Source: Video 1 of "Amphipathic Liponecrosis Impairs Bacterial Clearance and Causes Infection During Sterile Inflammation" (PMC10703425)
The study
The authors use patient samples, rodents and cultured cells to ask whether fatty acids released from fat during pancreatitis, when not bound to their carrier albumin, affect immune cells and their ability to clear bacteria.

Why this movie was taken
It is part of the work on how cells handle unbound fatty acid. It is live imaging of J774A.1 cells (a mouse macrophage line) loaded with MitoTracker (red, marks mitochondria). Linoleic acid (LA) carrying a fluorescent tracer, LA-coumarin (white; described as 2% of the total LA), is added about 25 s after the start. Single panel, both colours overlaid; one cell fills most of the field. An image was taken every 5 s; the printed clock (read as min:s) runs from 00:00 to 04:35. The label 'LA-Coumarin' is printed in the later part. Scale bar 10 µm. The file repeats frames, so many are identical. The exact LA dose for this movie is not stated.

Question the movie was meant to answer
Does the labelled fatty acid enter the cell, and if so, where does it go over time relative to the mitochondria?

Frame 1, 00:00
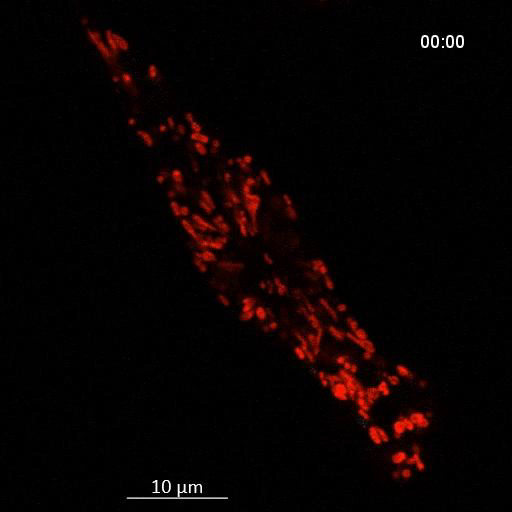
This is a single J774A.1 macrophage, stretched into a spindle more than 50 µm long, with its mitochondria marked by MitoTracker. Macrophages need working mitochondria for ATP, calcium handling and the reactive oxygen that helps kill bacteria. Fatty acids normally reach cells mostly bound to albumin, which keeps the free concentration low. Unbound linoleic acid can partition into the plasma membrane and cross it by flipping between leaflets, helped in many cells by proteins such as CD36. Inside, it can be activated to acyl-CoA and sent to mitochondria, ER or lipid droplets. In other systems, excess unsaturated fatty acid also uncouples or depolarises mitochondria. The experiment asks whether LA-coumarin enters and whether it reaches these organelles.

At this baseline, before LA is added, the mitochondria hold the dye well: they stand out sharply from a nearly dark cytosol, which fits intact, probably polarised organelles, although how far the signal depends on membrane potential varies with the MitoTracker used. They are mostly separate short rods and tubules, many aligned with the cell's long axis, with rounder, more crowded ones toward the lower, blunter end. Dim gaps between them probably hold the unlabelled nucleus and vacuoles. No clear LA-coumarin signal is present in or around the cell.

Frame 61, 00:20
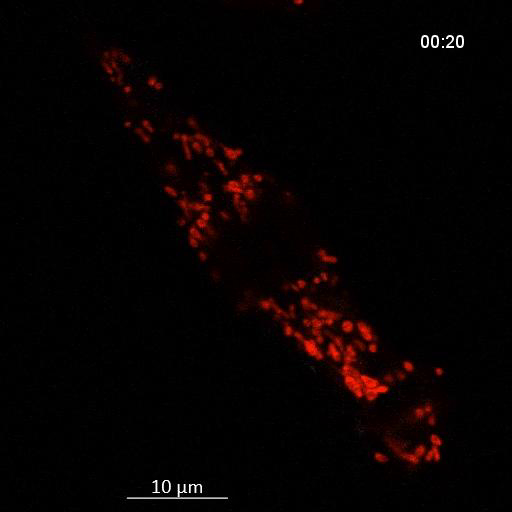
For the first 15 s the macrophage's mitochondria stay at rest: they keep their rod shapes, neighbours and MitoTracker signal, shifting only slightly, as expected from Brownian jiggling and short motor-driven moves. Between 00:15 and 00:20 the pattern changes along the whole cell. Many long rods give way to shorter, rounder profiles, the mid-cell loses most of its mitochondria, and those in the narrow tip appear farther back.

Simultaneous fission and transport throughout the cell within one 5 s step is unlikely. More probably, the optical section now crosses a different level of the cell, perhaps disturbed as LA was being added, so the short profiles need not mean fragmentation. The large mid-cell void is then probably the nucleus, with mitochondria packed around it. Some real cell shortening cannot be excluded.

The mitochondria remaining in view still hold the dye well, arguing against general depolarisation. No clear LA-coumarin signal has reached the cell, so uptake is not yet visible.

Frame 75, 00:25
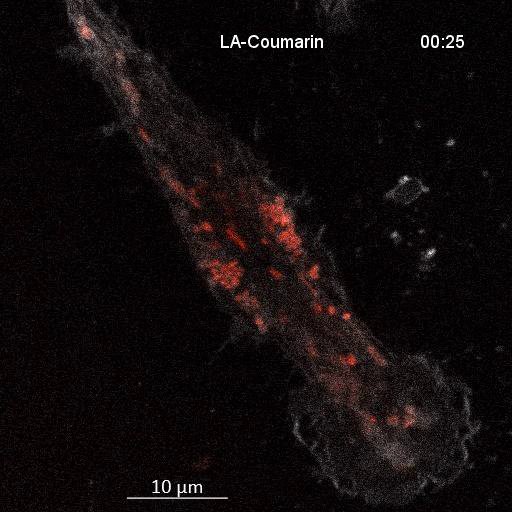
Labelled fatty acid has now reached the macrophage, within one 5 s step. LA-coumarin lines the plasma membrane most sharply, revealing fine protrusions and a broad, ruffled lamella at the blunt end that holds few mitochondria. A neighbouring cell's edge is labelled too. Such speed fits direct partitioning of unbound LA into lipid bilayer better than endocytosis. The fainter, diffuse signal inside suggests some LA has already crossed to internal membranes, although in the thin lamella it may include membrane above and below. Bright specks outside the cell may be LA aggregates or labelled debris.

The mitochondria again occupy different positions, with clusters flanking the mid-cell and rods in the former void. With thin protrusions now visible, the section probably lies nearer the substrate, beneath the nucleus; the cell extending beyond the earlier tip argues against real shortening. LA signal is already somewhat stronger over the mitochondria than just beside them, though thicker cytoplasm there could contribute, and their weaker MitoTracker signal cannot yet be read as depolarisation.

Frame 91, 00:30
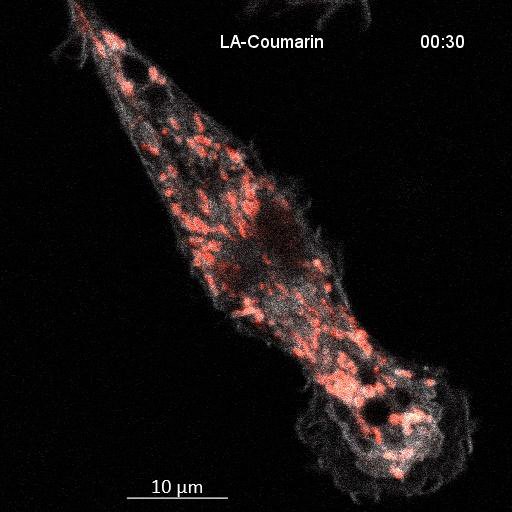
The macrophage now has labelled LA deep inside it, within about 5 s of the label first appearing. LA-coumarin forms a mottled haze through the cytoplasm, strongest over the mitochondria, where it is about half again as bright as just beside them, and also marked beside the nucleus, while the nuclear region and several round vacuoles stay dark. This fits LA crossing the plasma membrane and spreading into internal membranes, probably including ER, rather than filling the whole cell volume. Many mitochondria look paler because LA signal overlaps them, so some LA is probably already in or against their membranes, though nearby ER or channel bleed-through could contribute.

The section has probably moved up to mid-cell: the specks outside are gone, and faint MitoTracker haze marks where the two clusters lay at 00:25, now out of focus. Part of the LA increase may therefore reflect this thicker level. MitoTracker signal is strong again, so the earlier dimming was probably focus, with no sign yet of general depolarisation.

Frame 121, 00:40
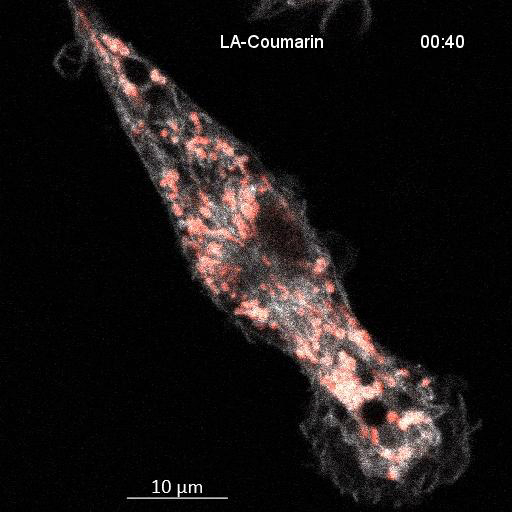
The macrophage keeps taking up LA, and more of it now reaches the mitochondria or membranes touching them. The same vacuoles and mitochondrial clusters stay in view, so this rise, unlike the earlier one, is unlikely to be mainly a focus change. Over 10 s LA-coumarin rises by about a third over the mitochondria and by nearly half in the cytoplasm just beside them, including patches beside the nucleus, probably ER or Golgi. The cell edge does not brighten, as expected if the plasma membrane filled almost at once and LA now passes through it to the larger internal membrane area. MitoTracker bleed-through alone would not make the mitochondria steadily paler, and a few near a vacuole remain low in LA. The nucleus and vacuole interiors stay comparatively dark.

Some mitochondria look shorter and rounder, but slight drift could explain this. MitoTracker stays visible, although its contrast falls as LA builds up over it and saturates the overlay. Filaments near the narrow tip have become a loop, and a faint rounded bulge appears beside the nucleus. These may be ruffles or early blebs, perhaps from LA loosening membrane from the cortex.

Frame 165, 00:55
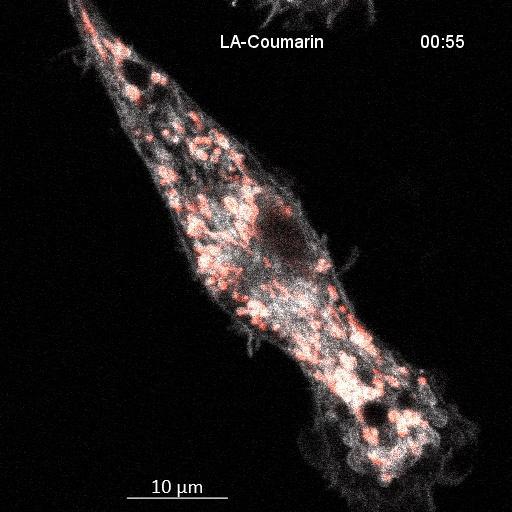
The macrophage's mitochondria keep gaining labelled LA, and even the slow ones are now catching up. LA-coumarin rises over 15 s in clusters from the narrow end to the blunt end, and the low-LA rods beside the blunt-end vacuole turn paler by 00:55. The perinuclear patch, probably ER or Golgi, brightens too, so mitochondria are a major but not exclusive destination. The nucleus and vacuole interiors stay dark, consistent with LA staying in membranes.

Those same rods now look like one rounder body, and some mitochondria toward the narrow end form small rings. Both could reflect early swelling or loss of tension after uncoupling, but a slight focus change could also do this. MitoTracker stays visible in the clusters, but its contrast keeps falling. Because bright LA saturates the overlay, this cannot be separated from a partial loss of potential; in endothelial cells unbound LA does lower MitoTracker Red (PMC9045865).

The bulge beside the nucleus became a thin filament and the loop near the tip collapsed, so these were probably mobile protrusions rather than blebs. At the blunt end, however, rounded outlines now replace many filaments, possibly the start of blebbing.

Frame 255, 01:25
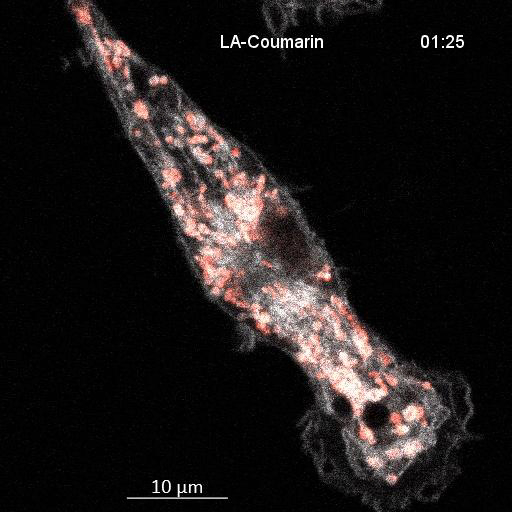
The macrophage's fast loading phase appears to be over: labelled LA peaks at about 01:00 to 01:10 and then changes little, as expected if entry approaches balance with exit, metabolism or a falling outside supply. LA-coumarin still overlaps the mitochondria and fills the perinuclear patches, probably ER or Golgi, while the nucleus and main blunt-end vacuole stay dark. A second LA-poor vacuole comes into view beside the main one. Some mid-cell mitochondria even look less pale than at 00:55, but a small focus shift could explain that.

Mitochondria stay marked by MitoTracker and keep rearranging. The rings toward the narrow end give way to short rods, and a thin tubule near the nucleus appears at about 01:00, then is lost from view. This weakens my earlier suggestion of swelling, though fission and out-of-plane movement cannot be separated here.

The rounded outlines at the blunt end become a thin lamella with a folded, shifting margin, so ruffling, probably actin-driven, now fits better than blebbing. The cortex therefore still appears active, with no visible sign of lysis.

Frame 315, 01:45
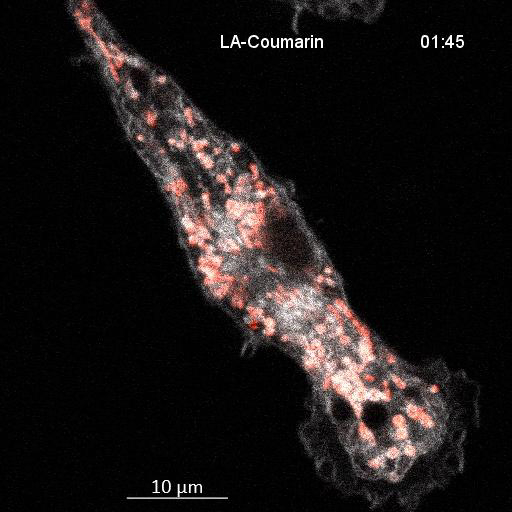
The macrophage's labelled LA now eases down slightly, while its mitochondria keep remodelling. LA-coumarin falls by about 8% over these 20 s across the cell, in the perinuclear patches as well as the mitochondria, and the large cluster beside the nucleus turns visibly less pale, with no new LA-rich site. Exit, metabolism or a falling outside supply could lower the signal, as could coumarin bleaching or a small focus shift, so this does not yet show that LA is leaving mitochondria in particular.

That same cluster, a nearly solid mass at 01:25, now resolves into rounded units, and rods at the blunt end's base give way to separate round bodies. Early fragmentation or rounding is possible, but long tubules now run along the narrow end and the neck, so the change is not uniform; motility and out-of-plane tilt also contribute. MitoTracker stands out again as the LA over it lessens.

Both blunt-end vacuoles and the nucleus stay LA-poor. The lamella keeps ruffling, and a small bulge replaces a filament beside the nucleus, more likely another transient protrusion than a bleb.

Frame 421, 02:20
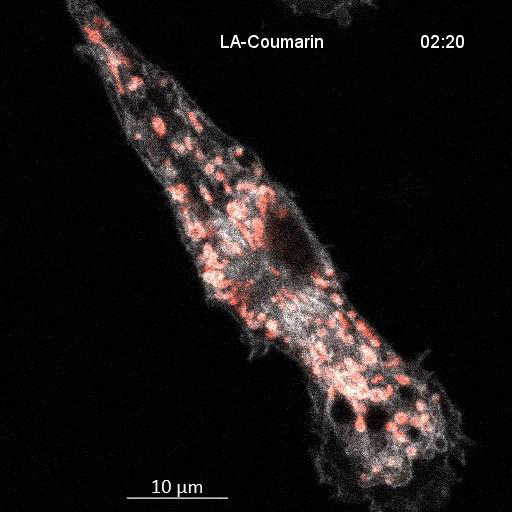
The macrophage's LA load settles onto a plateau, while its mitochondria keep regrouping. LA-coumarin slips a few per cent further until about 02:00 and then holds, still overlapping the mitochondria and perinuclear membranes without a new LA-rich site. A decline that stops in this way fits a new balance between entry and exit or metabolism better than steady bleaching alone.

The cluster beside the nucleus gradually opens into an arch with rods along the nucleus, so rounding is not universal. Yet clearly elongated mitochondria fall from roughly 37% to 28% of the profiles, most strikingly at the blunt end, and the neck's long tubule becomes shorter segments. Fission or rounding is possible, but tilt out of the section would look similar. At the blunt end, separate mitochondria gather around a small LA-poor vacuole, while the main vacuole looks smaller, probably because the section crosses it at another level. Mitochondria remain visible with MitoTracker.

The bulge beside the nucleus flattens and short spikes appear farther along the edge, supporting a transient protrusion rather than a bleb. The lamella draws in on one side, probably through continued actin remodelling.

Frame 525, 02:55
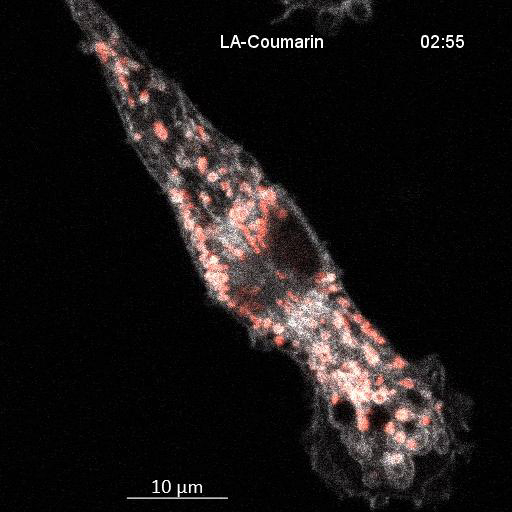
The macrophage holds its LA plateau over these 35 s, while mitochondria become shorter and rounder in places. LA-coumarin still overlaps the mitochondria and perinuclear membranes, the nucleus stays LA-poor, and MitoTracker stays visible.

The long tubule near the narrow tip survives for most of the interval, creeping toward the cell body, then appears as separate short pieces by 02:55. At the blunt end, mitochondria that ringed the small vacuole become scattered round bodies. Fission, perhaps promoted by LA stress, is plausible, but tilt out of the section remains possible. The rods beside the nucleus persist and the cell-wide mix of long and round mitochondria barely changes, so fragmentation is not general. The main vacuole narrows while its neighbour stays open, and mitochondria show along its margin, probably because the section is leaving it.

At the blunt end, LA-lined rounded outlines become clearer inside the lamella, and loops replace many of its spikes. These are probably folded ruffles, some perhaps closing into macropinosomes. The neighbouring cell's margin also shows loops, so early blebbing, which I had set aside, should stay open.

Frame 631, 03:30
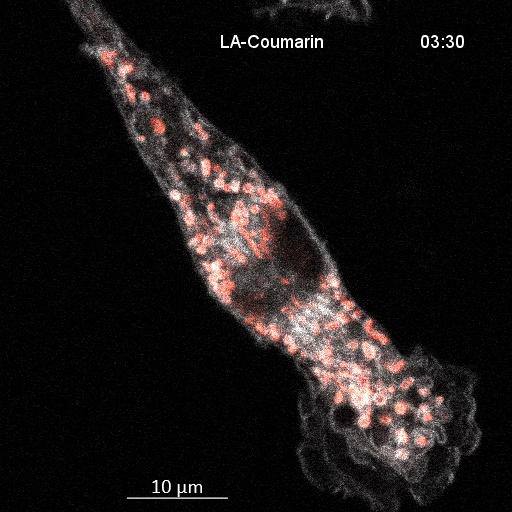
The macrophage stays at its LA plateau while its blunt-end lamella spreads. LA-coumarin still overlaps the mitochondria and the perinuclear patches, the nucleus stays LA-poor, and MitoTracker stays visible.

The main blunt-end vacuole is lost from view by about 03:05, with cytoplasm and mitochondria appearing in its place, while the second vacuole stays dark. Beside the dark nuclear oval, the haze of out-of-focus mitochondria fades, leaving a dim, mitochondria-poor zone that is probably another part of the nucleus. Together these suggest that the cell is slowly shifting relative to the optical section, though a vacuole could also shrink or move.

The lamella widens over these 35 s into a scalloped, LA-lined sheet that few mitochondria enter, while many rounded outlines inside it open or merge into folds. The neighbour's loops also flatten into a fringe. Both changes favour actin-driven ruffling over the early blebbing I left open, though some scallops could still be shallow blebs.

Along the nucleus, the row of mitochondria breaks into clumps and the rods beside it blur, probably partly by tilting out of the section. Blunt-end mitochondria remain round, but a rod along the neck persists, somewhat shorter. LA-promoted fission or rounding remains plausible but uneven.

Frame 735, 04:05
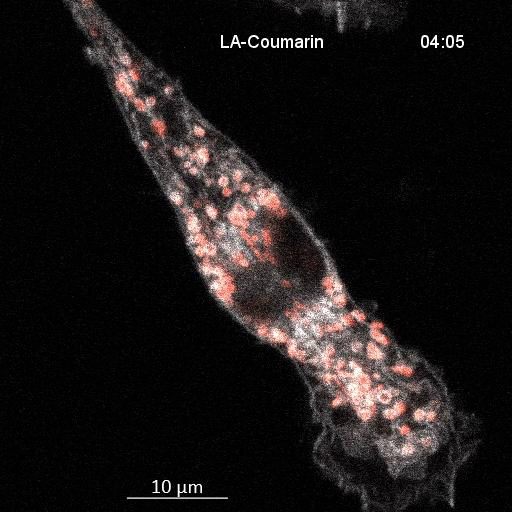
The macrophage's LA load stays near plateau while rounding of its mitochondria remains local. Short pieces in the narrow half become separate beads, the rods beside the nucleus fade to small pieces, and the thick rod along the neck lasts most of the interval, then is shorter and lobed by 04:05. The overall share of long mitochondria does not change clearly. The second blunt-end vacuole shrinks from view as LA-labelled membrane appears beside it, and the mitochondrial haze next to the nucleus keeps fading, so a slow shift of the section probably explains part of this, with fission or rounding under LA stress possible as well.

At the blunt end, one mitochondrion persists as an increasingly clear LA ring, while MitoTracker still marks its centre. It may therefore be a rounded mitochondrion with LA in or around its boundary rather than a true doughnut. In other cells, doughnuts form after uncoupling or hypoxia (PMC11371665), so swelling stays open.

The lamella narrows, its scallops giving way to straighter edges with pointed corners, while the neighbour's fringe becomes a sheet with spikes. Both suggest continued actin-driven ruffling and partial retraction, not blebbing.

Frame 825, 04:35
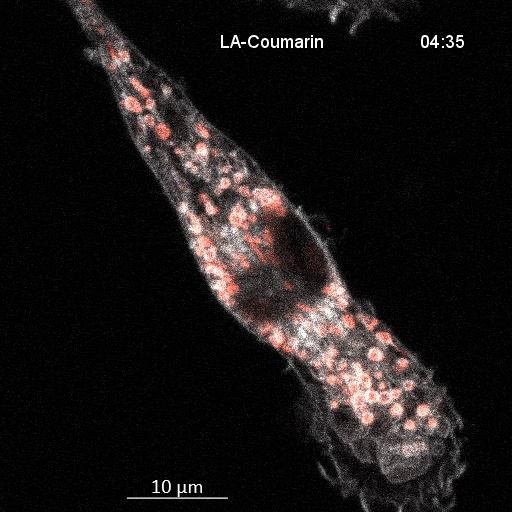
The macrophage ends with its LA load near plateau and its blunt-end mitochondria more clearly rounded. Elongated bodies there become separate spheres over these 30 s, and several now show an LA-bright rim. MitoTracker still marks their centres, so these look more like rounded mitochondria with LA at the boundary than empty doughnuts, although rim brightness partly masks the dye. This adds to the case for local rounding or swelling under LA stress, with a slow shift of the section still contributing. The response remains uneven: a short rod emerges near the narrow tip, and the rods beside the nucleus reappear around 04:20 before fading again, as if moving in and out of the section. MitoTracker stays visible, but without a potential-specific readout or an LA-free control, neither uncoupling nor LA as the cause is established.

The lamella breaks into folds and spikes, the neighbour's margin forms finger-like protrusions, and an LA-lined lobe at the blunt end sharpens. Actin-driven ruffling with partial retraction still fits better than blebbing.

Overall, labelled LA entered within seconds and overlapped mitochondria and perinuclear membranes, probably ER or Golgi, while the nucleus stayed LA-poor. Overlap cannot distinguish LA inside mitochondria from LA in adjoining membranes, or intact from metabolised tracer.

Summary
Unbound linoleic acid can dissolve into the plasma membrane, flip across it and spread to internal membranes. Before LA, this macrophage's mitochondria were mostly separate rods and tubules (00:00). LA-coumarin lined the cell surface by 00:25 and by 00:30 lay deep in the cytoplasm, about half again as bright over mitochondria as beside them, faster than endocytosis would readily explain. The cell edge then stopped brightening while LA built up over mitochondria and perinuclear membranes, probably ER or Golgi. It peaked at about 01:00 to 01:10, eased by about 14% across the cell by about 02:10, then held near that level. Entry may have come into balance with exit, metabolism or a falling supply; bleaching or focus could contribute to the dip. The nucleus and vacuole interiors stayed LA-poor, as expected for a membrane-seeking lipid.

Mitochondria kept moving. Clearly elongated profiles fell from about 40% to about 30% around 01:45 to 02:20 and stayed there, with local rounding clearest at the blunt end by 04:35. Fission or swelling is plausible, but the section also seems to have drifted slowly, as both large blunt-end vacuoles left view in turn. MitoTracker stayed visible, but bright LA saturates the overlay, so partial depolarisation could be hidden. The blunt-end lamella kept changing shape, probably through actin-driven ruffling, without visible lysis.

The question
The movie answers the question partly. Entry of the labelled fatty acid is clear: there is no LA-coumarin signal at 00:00, it lines the cell surface at 00:25, and it lies deep in the cytoplasm around a dark nucleus at 00:30. Its route is moderately clear: overlap with mitochondria is already present at 00:30, rises to 00:55 and lasts to 04:35, but perinuclear patches with little MitoTracker are labelled too, so mitochondria are not the only destination. One optical section cannot separate LA inside mitochondria from LA in touching ER, and bleed-through may add to the overlap. The tracer may also be metabolised or behave unlike native LA. With one cell and no albumin-bound comparison, this movie does not show that being unbound causes entry; in the paper's companion JC-1 movie, LA label in the cells falls after albumin is added.

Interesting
1. Mitochondria changed from rods to more rounded forms, several ending with an LA-bright rim around a MitoTracker-marked centre (00:00 against 04:35). This could be fission, or swelling from uncoupling or calcium overload. I am fairly sure of the rounding at the blunt end, but unsure of its cause. In the companion JC-1 movie, the same cell line loses about half its polarised signal within about 90 s of LA and partly regains it after albumin, while palmitate has little effect; in endothelial cells unbound LA reversibly lowers MitoTracker Red (PMC9045865). Depolarisation here is therefore plausible though not shown. Test: z-stacks with TMRM, with vehicle and albumin-bound LA controls, illumination controls, and Drp1 inhibition.

2. LA-rich, mitochondria-poor patches persisted beside the nucleus from 00:40 to 04:35. They could be ER or Golgi where LA is esterified, or simply dense membrane. I am confident they exist, but not of their identity. Test: ER, Golgi and lipid-droplet markers, a general membrane dye for comparison, and the acyl-CoA synthetase inhibitor triacsin C.

3. The lamella ruffled, formed rounded outlines (02:55) and ended as folds and spikes beside an LA-lined lobe (04:35). LA may alter cortical tension or macropinocytosis, which could affect bacterial uptake, or this may be normal ruffling, since the lamella was unlabelled before LA. My confidence in a LA effect is low. Test: LifeAct imaging before and after LA, dextran uptake, and a bacterial uptake assay.

